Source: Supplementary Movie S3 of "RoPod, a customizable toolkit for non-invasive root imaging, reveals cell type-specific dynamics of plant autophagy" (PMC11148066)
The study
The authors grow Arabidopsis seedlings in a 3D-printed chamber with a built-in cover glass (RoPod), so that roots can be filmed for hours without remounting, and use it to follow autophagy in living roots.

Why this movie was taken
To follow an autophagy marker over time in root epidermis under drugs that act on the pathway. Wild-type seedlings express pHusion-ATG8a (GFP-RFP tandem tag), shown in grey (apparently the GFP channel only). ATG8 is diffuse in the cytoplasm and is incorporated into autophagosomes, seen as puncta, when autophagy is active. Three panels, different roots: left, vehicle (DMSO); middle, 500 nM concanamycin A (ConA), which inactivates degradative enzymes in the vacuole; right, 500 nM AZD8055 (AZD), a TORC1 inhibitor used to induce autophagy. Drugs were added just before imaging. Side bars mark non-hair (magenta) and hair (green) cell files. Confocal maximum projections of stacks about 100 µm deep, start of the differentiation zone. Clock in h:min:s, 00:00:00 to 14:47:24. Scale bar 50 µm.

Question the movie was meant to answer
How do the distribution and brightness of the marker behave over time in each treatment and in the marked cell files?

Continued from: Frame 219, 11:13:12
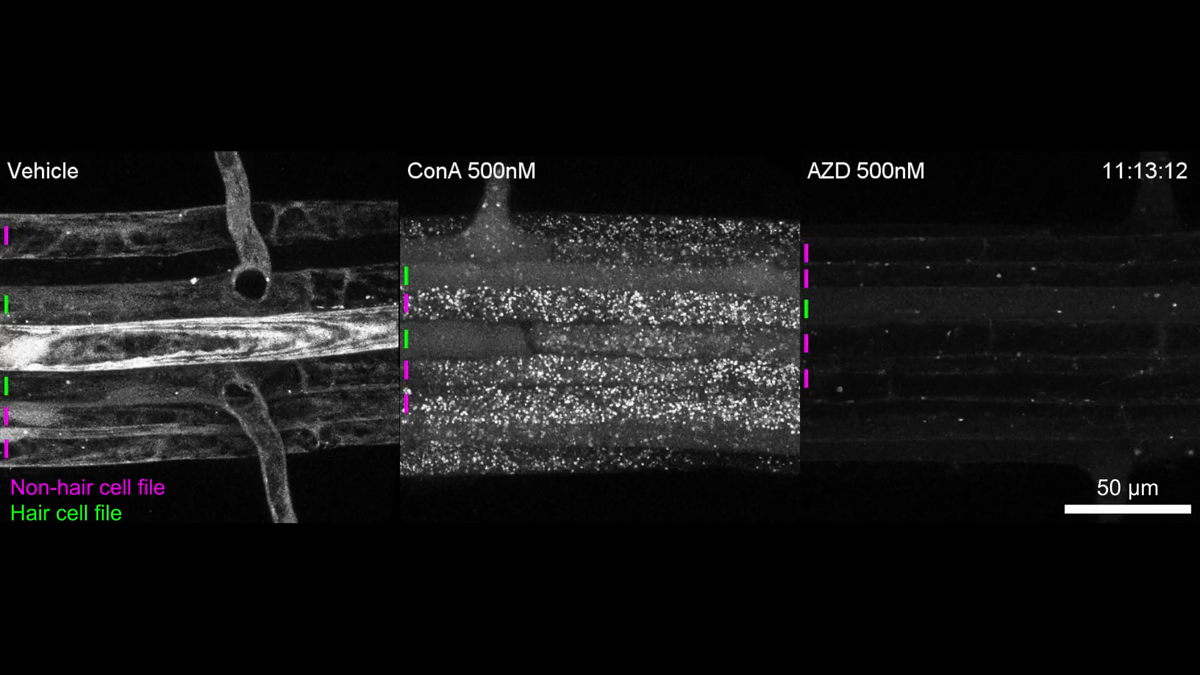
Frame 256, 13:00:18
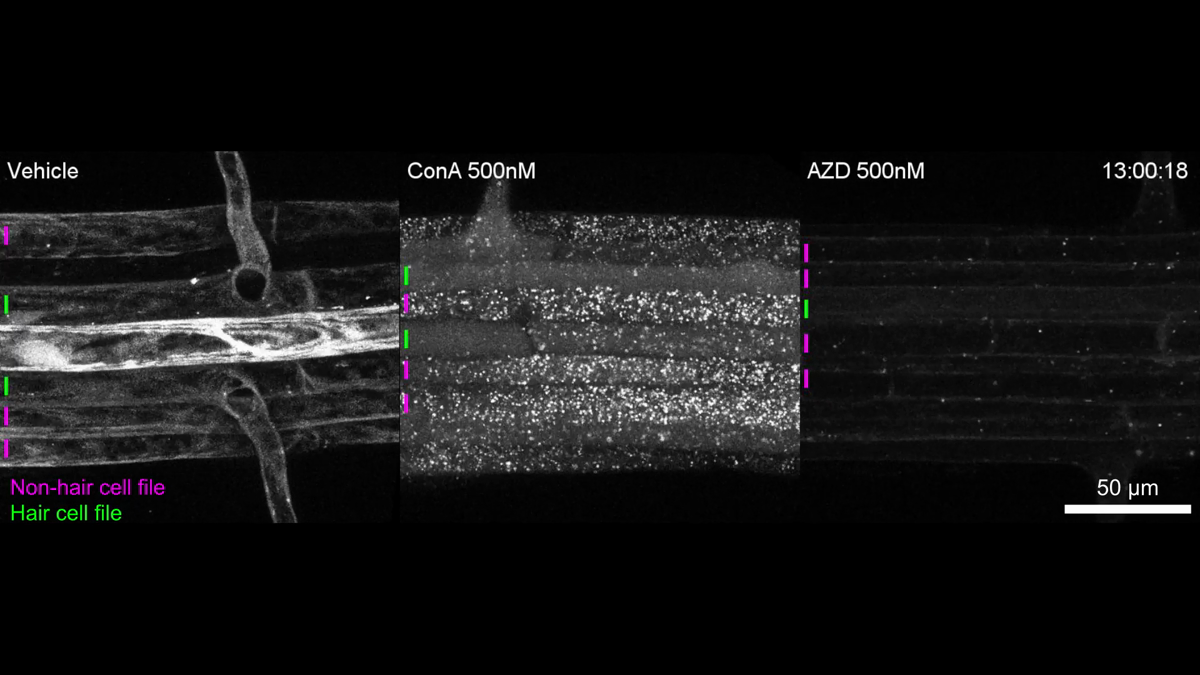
The ConA root is holding its stored autophagic cargo rather than adding clearly more. ATG8a puncta still pack the non-hair files, but they redistribute: small, sparsely filled patches come and go, and by 13:00:18 stretches of two non-hair files are thinner. Trapped bodies are probably drifting inside vacuoles, perhaps pushed aside by nuclei or cytoplasm that no longer glow; slow breakdown is possible too. The hair base keeps a small, fluctuating set of puncta, with a brief cluster near 12:14:24 that does not last, so delivery there has perhaps not stopped but nothing builds up. The more punctate cell of the second marked hair file holds its level.

In the AZD root, puncta stay sparse and the hair-file haze fades toward its neighbours' level. Cytoplasmic outlines look slightly clearer mainly because the cell interiors darken while the outlines hold steady. The loss of diffuse ATG8a from the cytoplasm has thus probably stopped as autophagosome formation subsides, but a real recovery of the pool is not shown.

The vehicle root keeps few, transient puncta. Its bright cell holds a thick cytoplasmic mass, probably around the nucleus, while strands rearrange; a non-hair neighbour forms a transvacuolar strand at 12:29:42 and loses it by 12:45:00, fitting actin-based streaming.

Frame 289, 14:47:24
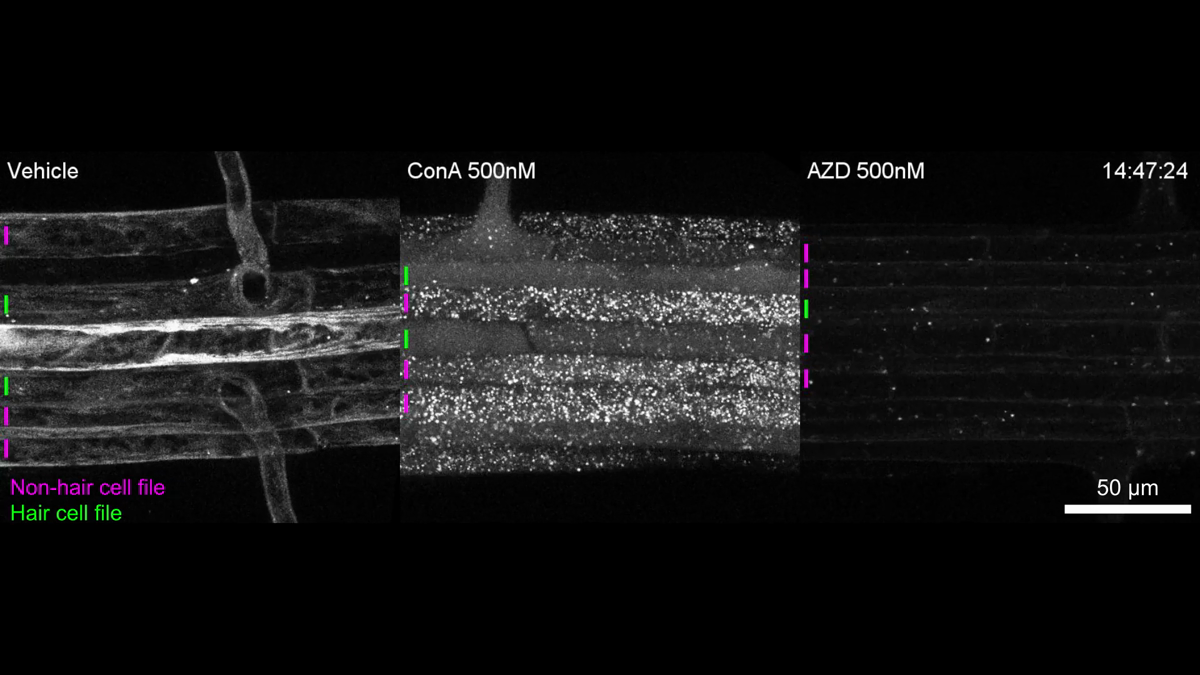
The ConA root ends holding its autophagic cargo rather than digesting it. ATG8a puncta still pack the non-hair files, and stretches that were thin at 13:00:18 have partly refilled by 14:47:24. This favours bodies drifting inside vacuoles over local breakdown, though some new delivery could contribute. The more punctate cell of the second marked hair file goes the other way, losing about a third of its puncta while its haze persists. Bodies there are probably dispersing, or slowly breaking open and releasing GFP into a poorly acidic vacuole. The hair base keeps its haze and only a few fluctuating puncta.

The AZD root keeps weak outlines and a few scattered puncta. Some look brighter from 13:30:54, with a small peak near 14:02 that soon falls back, so there is no sustained second wave of formation and the early response remains transient.

The vehicle root stays low in puncta while streaming continues. In its bright cell, a thick strand frays by 13:15:36, re-forms by 13:30:54 and merges into the side layers by 13:46:12; the presumed nucleus shifts to the side wall and away along the file. Cytoplasmic motion therefore persists without an autophagic surge.

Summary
ATG8a joins forming autophagosomes, which deliver cargo to the acidic vacuole, where the cargo is digested and GFP is quenched. GFP puncta therefore reflect both formation and clearance. The vehicle root kept few puncta throughout, while its cytoplasm streamed and its hairs grew, so long imaging alone caused no autophagic surge. The ConA root began with many puncta, lost most by 00:30:36, then gained them again from about 02:02:24 to 02:17:42. Non-hair cells became densely packed by 07:08:24, changed little after 10:12:00 and stayed full at 14:47:24, while most marked hair cells became hazy, one keeping about half the non-hair density. This fits cargo arriving in vacuoles that cannot digest it. The AZD root responded earlier, from about 01:31:48, consistent with released TORC1 restraint. Its puncta peaked near 03:03:36 and stayed abundant while diffuse ATG8a dimmed, then declined mostly after 05:36:36 to sparse levels, probably because clearance outpaced formation. Hairs started in all three roots, so neither drug immediately blocked tip growth.

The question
The movie answers this partly. The time courses are clear: the vehicle stays low, AZD gives an early, transient rise (02:33:00, 05:21:18, 11:13:12), and ConA gives a later, sustained accumulation (05:21:18 to 14:47:24). All three roots dim by about a fifth to a quarter in the first 75 minutes; after that the vehicle and ConA roots hold roughly steady or brighten, while AZD keeps losing diffuse signal. The cell-file difference is striking under ConA but develops late: a hair file was among the first to gain puncta (02:33:00), then lost them as the non-hair files filled (05:21:18 onward). Under AZD, the hair file gained puncta about half an hour after the non-hair files but lay within their range by 02:33:00 and at 05:21:18; vehicle has too few to compare. One root per treatment, GFP without RFP, and depth projection leave flux, vacuolar location and part of the dimming unresolved.

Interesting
First, hair-file haze is not unique to ConA: vehicle hair files fill evenly from about 08:00 and the AZD hair file has a slowly fading haze. Neighbouring cells of one ConA hair file also differ. Other work reports higher autophagic flux in hair-forming than in non-hair cells [PMC13197226], so few late puncta need not mean little delivery; hair-cell vacuoles may break bodies open faster. I am confident of the pattern, not the cause. RFP imaging, vacuolar pH dyes and an atg5 or atg7 background would test it.

Second, an unmarked vehicle file between two hair files stays much brighter than its neighbours yet forms few puncta. ATG8a abundance alone may not drive autophagosome formation, with upstream activation limiting; uneven transgene expression probably explains the brightness. Confidence is moderate. Comparing punctum number with reporter level across many cells, with and without AZD, would test it.

Third, the ConA root's initial puncta vanish within 30 minutes, and the AZD root's fall by about a third. Handling may trigger a brief autophagic burst before ConA blocks clearance. Confidence is low, since only the ConA root shows it strongly. Pre-drug imaging of replicate roots, with rested and mock-handled controls, would test it.

